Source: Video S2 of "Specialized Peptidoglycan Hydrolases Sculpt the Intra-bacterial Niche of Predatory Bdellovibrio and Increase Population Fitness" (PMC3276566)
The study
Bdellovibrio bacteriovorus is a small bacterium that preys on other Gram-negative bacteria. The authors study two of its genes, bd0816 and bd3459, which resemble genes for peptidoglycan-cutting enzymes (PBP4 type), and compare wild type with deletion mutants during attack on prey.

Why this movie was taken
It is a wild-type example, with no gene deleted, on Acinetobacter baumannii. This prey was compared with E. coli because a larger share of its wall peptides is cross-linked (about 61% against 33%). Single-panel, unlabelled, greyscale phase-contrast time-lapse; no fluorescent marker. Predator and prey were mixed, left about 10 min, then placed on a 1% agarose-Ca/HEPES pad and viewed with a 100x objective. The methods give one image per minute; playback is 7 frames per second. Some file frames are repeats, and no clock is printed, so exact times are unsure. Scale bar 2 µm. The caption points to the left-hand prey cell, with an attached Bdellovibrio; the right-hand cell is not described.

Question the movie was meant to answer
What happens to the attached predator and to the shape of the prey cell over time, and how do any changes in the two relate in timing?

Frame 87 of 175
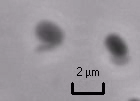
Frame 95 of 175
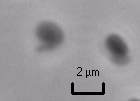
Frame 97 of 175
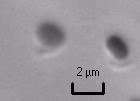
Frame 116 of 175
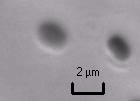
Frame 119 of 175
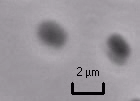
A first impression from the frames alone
Curved body travels about halfway round an intact prey, always in one direction, lying along its contour. Seen: a pale body appears at the lower pole at frame 87, moves on to the flank (about 112-130), reaches the far-pole shoulder (151), crosses that pole and shows as a dark arc at the opposite shoulder by 173. The dark cell hardly turns. In the edge-on views the arc follows the prey outline with a pale gap. Inference: a second Bdellovibrio is probably moving sideways along the prey with its concave side inward, in bursts separated by pauses, instead of being fixed by one pole. This would be a searching stage before, or instead of, commitment. Bdellovibrio is known to glide on solid surfaces; such long travel around a prey cell is not explained by the background. A predator in a widened periplasm or a sliding membrane bleb remains possible.

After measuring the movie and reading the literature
A hunting bacterium shifts halfway round its prey
In one movie, over about 24 one-minute images, a curved predator cell that had probably been lying free nearby appears beside a second prey cell and shifts about halfway round it in mostly one direction, while the prey neither turns nor rounds up; whether the predator drives this itself is untested.

This is one event, in 1 of 6 movies; the cause of the movement was not tested and cannot be from this file.

The first reader saw largely correctly. Beside the right-hand Acinetobacter cell a thin curved body changes position from the lower pole, up the left flank, across the upper pole to the opposite shoulder. In a ring just outside the prey, darkness never exceeds 14 grey levels before frame 87, and reaches 21-44 afterwards where focus allows. Its centre moves from 278 to 76 degrees, about 202 degrees clockwise, roughly 2.9 µm. The prey's axis stays within 33-46 degrees and it does not round up, whereas the left prey does. Each image is repeated about 3.4 times, so this is 25 images, about 24 minutes.

The reader missed where the body probably came from. A C-shaped cell 1.3-1.4 µm long lay by the scale bar; it is present at frame 86 and absent at 87, exactly when the companion appears. This argues strongly against a bleb or a predator already in the periplasm. That the two bodies are one cell is inferred, since images are a minute apart.

Measurements against the reading: 3 of 18 usable steps go backward. Frames 97-118 are at another focus, and the one angle obtained there (298 at frame 110) is a further backward step; the sign test weakens from about 0.008 to 0.02. 'Searching before or instead of commitment' is untested: the movie stops, and wild-type attachment on this prey averages 35 minutes.

What moves it is open. The average, about 7 µm/h, is near the 9.49 µm/h of one gliding mutant cell on the same kind of pad. But about 1.2 µm of the path falls in the last two intervals, gliding is said to start after incubation, and a curved cell held in liquid round the prey, with the stage moving every minute, could drift. I put active movement at about 40%.

Of five other movies, none gives a long circuit. Pole-attached cells hold their place in S1, S7 and S9, so travel is not general jitter. S5 has a brief side-on body, but identity is lost; S7 has short visits; in S4 an attached cell changes posture.

The source passages, Figure 3 and Figure S3 do not mention it; Figures S5 and S7 remain unopened. Reviews describe reversible attachment, recognition and surface scouting; none of the passages read describes circling one prey. The key gliding paper could not be opened. So this is one real example, not found reported, fitting a known reversible stage. Imaging every few seconds, with motility mutants and dead cells as drift controls, would settle it.

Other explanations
1) Passive: a curved cell held by the liquid film round the prey and nudged by Brownian motion, flow or stage moves (motorised stage revisiting 6 fields each minute). For: pauses and jumps, back-steps. Against: one-way bias, p about 0.008-0.02, post hoc. Not tested (needs dead-cell control). About 45%.
2) Loose tether (pole, flagellum or pilus) with the body swinging or re-attaching. Against: the whole body goes from one prey pole to the opposite shoulder, so one fixed contact cannot account for it. About 10%.
3) Several visitors in turn. For: one-image visitors in S7; defocus at 97-118. Against: gradual shifts at 127-148, companion seen by eye in every image. About 5-8%.
4) Prey turning under a fixed predator. Against: needs about 200 degrees of in-plane turning; the axis stays within 33-46 degrees. Below 2%.
5) Membrane bleb or predator in a widened periplasm. Against: free curved body before, separate arc beyond a lighter gap, unchanged prey shape. No membrane dye, so not directly tested. Below 3%.
6) Compression, focus or sharpening artefact. Focus alters the look (97-118, 157-158), but the travel far exceeds the pre-arrival ring signal. Below 2%.

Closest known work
Nearest opened: PMC10482364 (passages): Bdellovibrio adheres and a recognition process follows during which 'it may leave or progress to committed attachment'; also mentions surface scouting. Same: an uncommitted stage. Left as new: the position shift of about 200 degrees round one prey over about 24 min, in one event.
PMC3983030 (opened, passages): gliding on 1% agarose/Ca-HEPES, which 'allows exploration of environments for potential prey'; one delta-mglA cell at 9.49 µm/h. Same: surface and speed scale. Differs: gliding over agarose, not round a prey.
PMC10225642 (opened, passages): reversible then irreversible attachment.
PMC10769870 (opened, passages): surface adhesins at pole, midcell and flagellar pole; no such travel in passages read.
PMC3271064, PMC11025332 (opened, passages): gliding exit, invasive-pole markers; nothing on circling in passages read.
PMC3133215 (Lambert 2011, gliding to scout for prey): could not be opened; the likeliest place for a similar observation.
PMC8938487 (abstract opening only): origin of predator curvature.

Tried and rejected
Bleb or periplasmic predator: disfavoured by the free curved body at 86 that vanishes at 87. Prey turning: rejected by stable axis. Repeated frames: counted, so pauses inside a repeat block were not read as biology. Ring tracking through 97-118: failed at that focus; only a faint radial ridge at about 245-305 degrees could be read, and the one angle obtained points backward. Strict one-way travel: rejected. Repeat in S5: a body lies parallel under the right prey at 20, is off at 23, and a body is at the right pole from 27; identity lost, not counted. S7: one- or two-image visitors, not a circuit. S4: posture change without circuit. Lambert 2011 could not be opened.

